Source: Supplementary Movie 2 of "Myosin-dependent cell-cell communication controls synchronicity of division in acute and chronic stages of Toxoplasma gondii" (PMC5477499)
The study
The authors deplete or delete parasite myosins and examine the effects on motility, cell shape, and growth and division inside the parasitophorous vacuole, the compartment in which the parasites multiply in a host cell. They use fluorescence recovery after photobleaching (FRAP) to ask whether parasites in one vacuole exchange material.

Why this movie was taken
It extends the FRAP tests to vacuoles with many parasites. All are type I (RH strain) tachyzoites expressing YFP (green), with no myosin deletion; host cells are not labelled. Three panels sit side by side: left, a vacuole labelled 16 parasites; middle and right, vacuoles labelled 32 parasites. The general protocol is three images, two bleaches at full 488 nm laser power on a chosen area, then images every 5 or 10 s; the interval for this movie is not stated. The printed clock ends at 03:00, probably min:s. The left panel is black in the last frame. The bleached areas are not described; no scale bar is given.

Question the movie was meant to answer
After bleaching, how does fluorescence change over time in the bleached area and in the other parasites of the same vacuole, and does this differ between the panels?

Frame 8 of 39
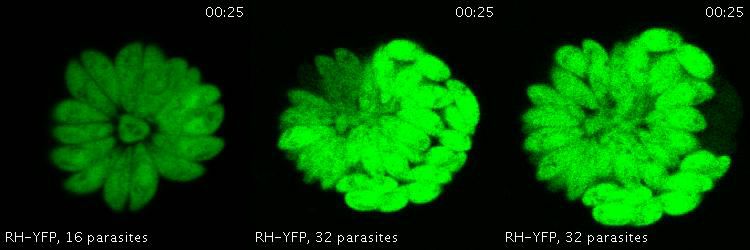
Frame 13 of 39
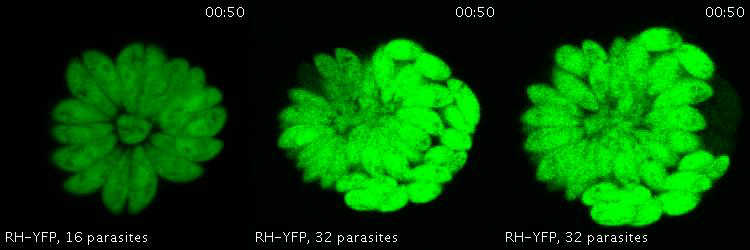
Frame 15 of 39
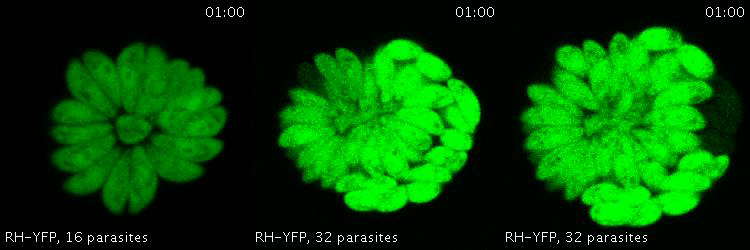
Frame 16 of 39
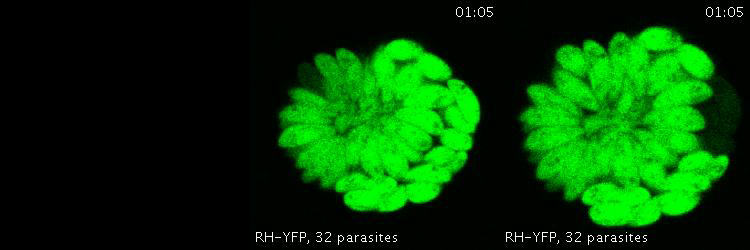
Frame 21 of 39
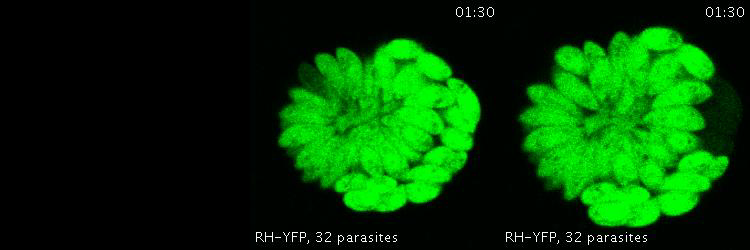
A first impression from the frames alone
One bleached tachyzoite refills late and does not follow a simple decelerating curve. Frames: it barely gains in the first minute while neighbours on both sides refill, then rises clearly from about 01:30, reaching nearly 80% of its neighbours' level by 03:00, evenly along its length with a sharp border. Inference: a fixed narrow link to a large bright pool should give the fastest uptake first. A delayed rise suggests either a link in series, so its donor was itself bleached and had to refill first, or a link that widened during the recording. The late gain continues after neighbours have nearly stopped, which a series delay explains less easily. The view of the parasite also changes around frame 23, so focus could shape the curve.

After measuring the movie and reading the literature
One bleached parasite refills late, then faster
In one cluster labelled as 32 Toxoplasma parasites, one bleached parasite brightened slowly for about 90 seconds while its bleached neighbours refilled, then brightened about twice as fast; an indirect route, a changing link, or a tilt of the cluster could each produce this.

Toxoplasma tachyzoites in one vacuole share soluble protein, so a bleached parasite normally refills from its siblings, fastest at first. In the middle vacuole a sector was bleached, and one parasite there behaved differently. The cause cannot be settled from this file: it holds one optical plane, one bleach and one such parasite.

What is seen. The parasite's outer part rose only from 14 to 38 grey levels in the first minute, when bleached neighbours had reached 144-180; it then climbed to 133 by 3:00. Its slope doubled, from 0.35-0.45 to about 0.9 per second, near 90 s. A constant link to a measured neighbour misses the curve by about three to five times the noise in all three regions measured on this parasite. Some of the early rise may be stray light: bleached parasites that never refill sit at 30-39.

Does it repeat? Not clearly. Of five bleached areas fitted in three other movies, four had late/early ratios of 0.68-1.75; the fifth had a larger ratio than ours but is noisy and clipped at zero. Two knockout bleached areas stayed dark.

What could explain it. First, a series route: three unseen bleached compartments between this parasite and its neighbours fit at or near noise in every region, including the late gain; one does not. The first reader thought a series delay explained the late gain poorly; a longer chain explains it. Second, tilt. From frames 20-26 a dark gap opens at the parasite's base, and its edge then recedes. An optical gain from 60% to 100% with an ordinary constant link to the upper neighbour also fits close to noise. It fits worse if early capture was 80% or more, which pre-bleach brightness and an almost fixed early outline suggest but, near saturation, do not prove. Third, a link that widened: good for the outer part, poorer for the mid body. I put these at about 40%, 35% and 20%.

So the first reader's observation stands. A fixed link seen with fixed optics fails, but a fixed link with changing optics does not, and the reader's focus warning was justified.

The source paper reports slower and partly lost connection in large vacuoles. Its Supplementary Fig. 5b pools the bleached sector and bends upward again after about 110 s without comment. The nearest paper opened shows neighbour-restricted, slow refilling in a mutant despite physical continuity. What is left is one late-rising trace. A z-stack with a second bleach of this parasite alone would separate the accounts: a series route through bleached donors should lose most of its delay, and a tilt would be measured directly.

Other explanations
1) Tilt or focus combined with an ordinary constant link: about 35%. FOR: tilt accompanies the late gain. In a new test, letting optical capture rise from 60% to 100% with a constant link to the upper neighbour gives rmse 2.11 (tip), 2.49 (mid) and 2.95 (moving), at or close to noise. This went against my first report, which treated optics as needing 15% capture. AGAINST: before bleaching the tip equalled the left neighbour (239 each), and its edge shifted only about 1 px between frames 2 and 20, which suggests high early capture; near-saturation weakens that. With capture held at 80% or more the fit is worse (2.6-7.2). With the left neighbour as donor even 60% is worse (2.5-3.9).
2) Link that widened near 90 s: about 20%. FOR: stepped link rmse 1.8-2.2 (tip) and 2.4-2.9 (moving), rate up about three- to sixfold depending on ROI and donor; change at the base at the same time. AGAINST: mid body fits a step poorly (2.9-3.5) and rises gradually; one event; the tilt explains the coincidence without any change in the link.
3) Stray light alone: about 3%; it cannot give a late rise after neighbours nearly stop.
4) New synthesis: about 1%; the paper saw no recovery in 3 min when a whole vacuole was bleached.
5) Clipping or splicing: about 1%.

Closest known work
Nearest: PMC6785269 (CAP, opened). Sequential FRAP plus FIB-SEM: wild-type-like vacuoles refill from all parasites; CAP-deleted ones mainly and slowly from one close neighbour, although all are joined by tubes of about 300 nm. Same: unequal exchange despite physical continuity. Differs: mutant, one parasite bleached at a time.
PMC6147133 (ASH4, opened): distributed, single-donor or no recovery, regardless of strain.
PMC6372287 (formin, opened): plateau by about 1 min.
PMC5375643 (F-actin network, opened): recovery by about 20 s.
PMC5477499 (source): same vacuole, pooled curve.
Left as new: one individual trace with late upturn in an unmodified vacuole, n = 1, confounded by tilt. I read passages, not every figure, of these papers.

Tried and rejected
Rejected, with optical capture fixed: constant link to a fixed pool, either neighbour, their mean or the core. Disfavoured: one unseen donor; no early uptake with stray light only, especially in the mid body; one-off focus step (2.5-4.2). Not rejected: slow optical gain from 60% with a constant link.
The deepest ROI ('base') was not used for kinetics because a brighter neighbour overlies it before frame 23. The step-versus-constant test is not specific: it also preferred a step in s6 (ratio 0.74, BIC gain 26), in one neighbour (ratio 0.64, gain 14) and weakly in others, and it gave meaningless late ratios in traces already at plateau (neighbour tip 14.5, left panel 5.1).

